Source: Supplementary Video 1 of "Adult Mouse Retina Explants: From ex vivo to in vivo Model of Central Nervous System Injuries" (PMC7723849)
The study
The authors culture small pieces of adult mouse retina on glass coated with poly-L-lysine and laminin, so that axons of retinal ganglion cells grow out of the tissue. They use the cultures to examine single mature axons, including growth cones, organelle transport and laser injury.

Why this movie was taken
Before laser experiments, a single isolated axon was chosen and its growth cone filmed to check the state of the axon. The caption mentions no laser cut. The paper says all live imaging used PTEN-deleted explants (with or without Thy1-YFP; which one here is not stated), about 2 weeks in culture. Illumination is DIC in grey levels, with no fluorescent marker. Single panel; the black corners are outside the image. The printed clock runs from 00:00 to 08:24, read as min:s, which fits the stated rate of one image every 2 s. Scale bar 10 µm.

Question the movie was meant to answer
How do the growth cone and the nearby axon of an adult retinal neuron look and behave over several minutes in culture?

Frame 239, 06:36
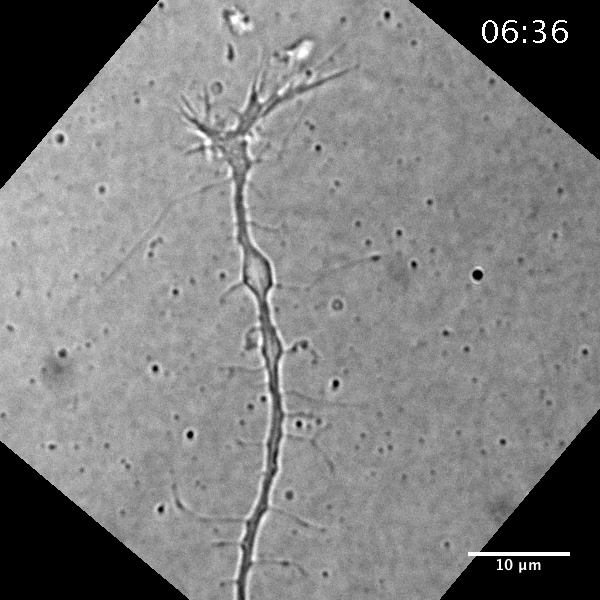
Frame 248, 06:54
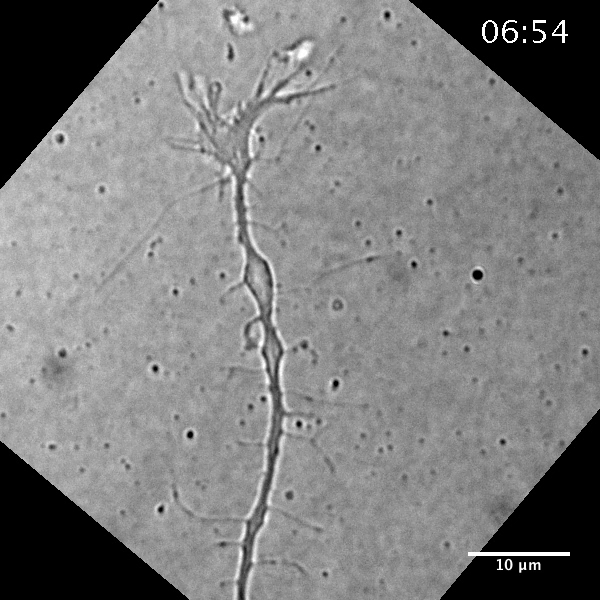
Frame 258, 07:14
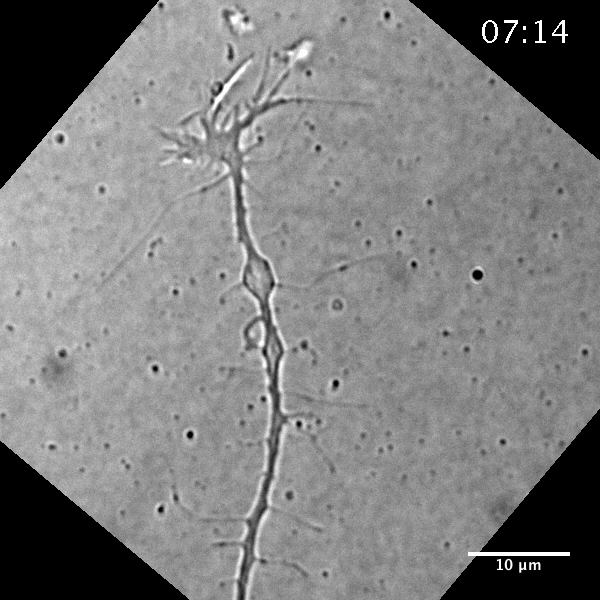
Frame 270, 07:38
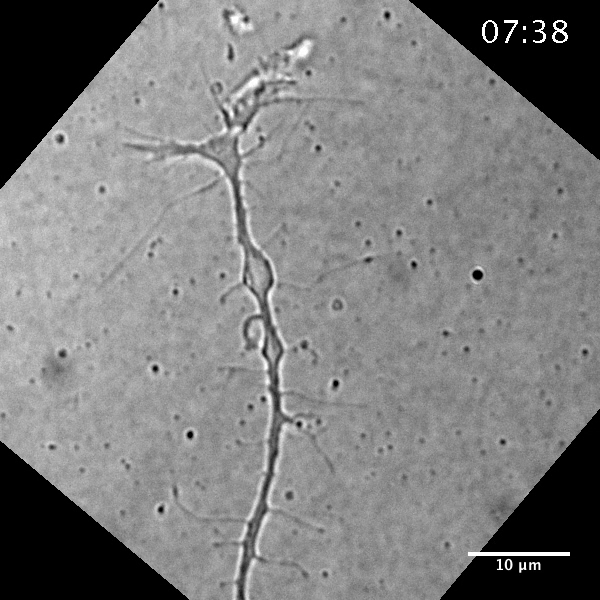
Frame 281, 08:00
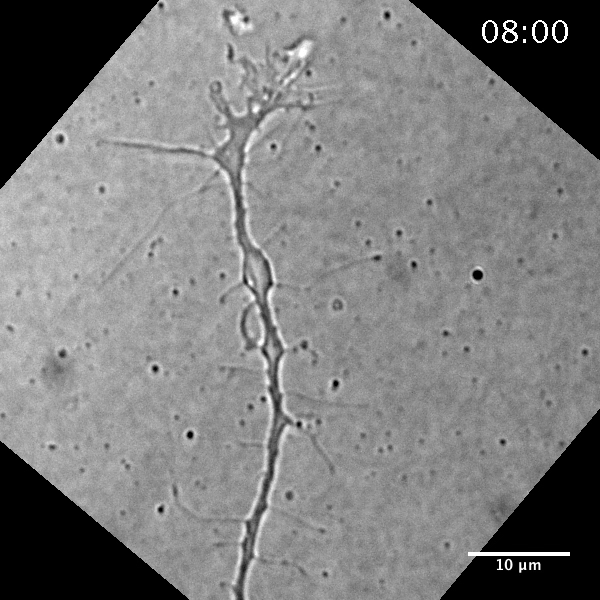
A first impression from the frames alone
The growth cone may shed a small particle and leave it on the substrate. Seen: no distinct dark particle is evident here at 06:28. Refractile folded membrane lies at this edge at 06:36, and a compact dark particle is present from 06:42. It stays beside the trunk or on a short spike until about 07:40. By 07:54-08:00 it sits roughly 1 µm farther out, detached, and it stays there to 08:24 while the cone reshapes. Notes treated it only as a particle lost from a spike, not as something that had recently appeared. Inference: the cone may pinch off folded membrane as a vesicle or fragment. A local excess-membrane disposal route would fit the constant folding. Captured floating debris, or a particle previously hidden under membrane, are strong alternatives.

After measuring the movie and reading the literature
Growth cone moves old debris, not new particle
The speck that seems to be shed by this one nerve growth cone was almost certainly already lying on the glass from the first image: the cone grew over it, and it ended up about 5 micrometres to the side.

What could not be tested comes first. There is one event in one movie, no membrane label, and a 28 s stretch (frames 227-240) in which the particle is hard to follow. The other three movies opened cannot show such an event.

The first reader saw a dark particle appear beside the growth-cone trunk at about 06:40 and end up detached on the glass, and suggested that the cone had pinched off folded membrane. The particle and its late movement are real: it holds one place in 38 of 38 frames (241-278), later on the tip of a short spike, then shifts about 1.3 µm in 2 s and stays still for the last 15 frames, with no visible strand.

It is almost certainly not new. From the very first image an equally dark particle lies just ahead of the cone, detected in 99 of the first 100 frames. The cone then grows over it. A dark spot is still detected at that pixel in 9 of 13 frames up to frame 226, against about one in ten at random nearby points. At 227 a dot is at the cone's right edge, and detections creep along that edge until the clear particle emerges at 241. When the cone later pulls away, in frames 288-293, the original place is bare glass.

The bookkeeping agrees. Of 27 strong particles early in the movie, one is lost, the overgrown one. The one genuine gain is the supposedly shed particle; a second apparent gain was present earlier. The rest stay within about a pixel, so drift is excluded. Contrast matches before and after, although ordinary particles nearby look the same.

Some measurements are less kind. Strict template matching fails at the old site from frame 214, the step from 226 to 227 is large (about 1.9 µm), the dot is fainter at the cone edge and is not separable in frame 232, and a separate dark blob sits at the trunk edge in 238-240. Identity across the gap is therefore inferred.

The best reading is mechanical: the cone overgrew a particle and displaced it about 5 µm. Whether it passed above or below, was pushed or pulled, and what it is made of are untested.

The source text passages and figures inspected do not mention it. Growth cones displacing beads by 2-3 µm is established; membrane particles shed by macrophages are about 30 nm. This is an ordinary event, of use mainly as a caution to examine the substrate ahead of a cone before calling a particle shed.

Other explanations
1. The cone pinched off membrane as a new vesicle: about 2%. For: folds lie at that edge at 238-240, a stronger dark blob is at the trunk edge (242-244,142-144) in 238-240, and the particle later sits on a spike. Against: it needs A to vanish unseen in the same seconds as a matching dot appears; no neck or strand resolved. Not testable without a membrane marker.
2. Floating debris captured from the medium: about 2%. For: the first isolated view is abrupt (240 to 241). Against: no approaching or defocused particle seen, and the loss of A stays unexplained.
3. A stationary particle merely uncovered: below 1%. B and C had no match before, and A is empty at the end.
4. Drift, focus change or splice: below 1%. Kept particles move 0-1 px.

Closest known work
Nearest: PMC2034605 (passages opened): growth cones of sensory neurons displace 1 µm silica beads by 2-3 µm; lamellipodia can remove an obstacle, often by growing underneath and lifting it. Same: a cone displacing a small object. Differs: beads in an optical trap off the substrate, dissociated sensory neurons, forces measured. What is left as new is only one uncontrolled example in an adult retinal axon, with a particle that began on the glass.
PMC4713067 (passages opened): the same assay, with pushes and lateral pushes and retractions of beads.
PMC5299216 (passages opened): a bead bound to a fibroblast lamellipodium is carried rearward by actin flow; here the motion is sideways.
PMC6750930 (passages opened): macrophages leave behind membrane particles of about 30 nm as filopodia and lamellipodia move; the shedding analogue, far smaller, not supported here.
PMC3765352 (abstract opening only): growth cones and raised obstacles.

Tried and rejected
Template tracking through frames 213-241 gave many competing matches among folds, so no continuous automatic track is claimed; the path in a check was picked from a list of detections. The fixed specks at (258,129) and (217,117) were rejected as origins: both stay in place, and the first is fainter. The second census gain (584,352) was a threshold effect. Late dark-spot hits at A (frames 285-287) were cone edge. Automatic scale-bar reading failed, so micrometre values are approximate.

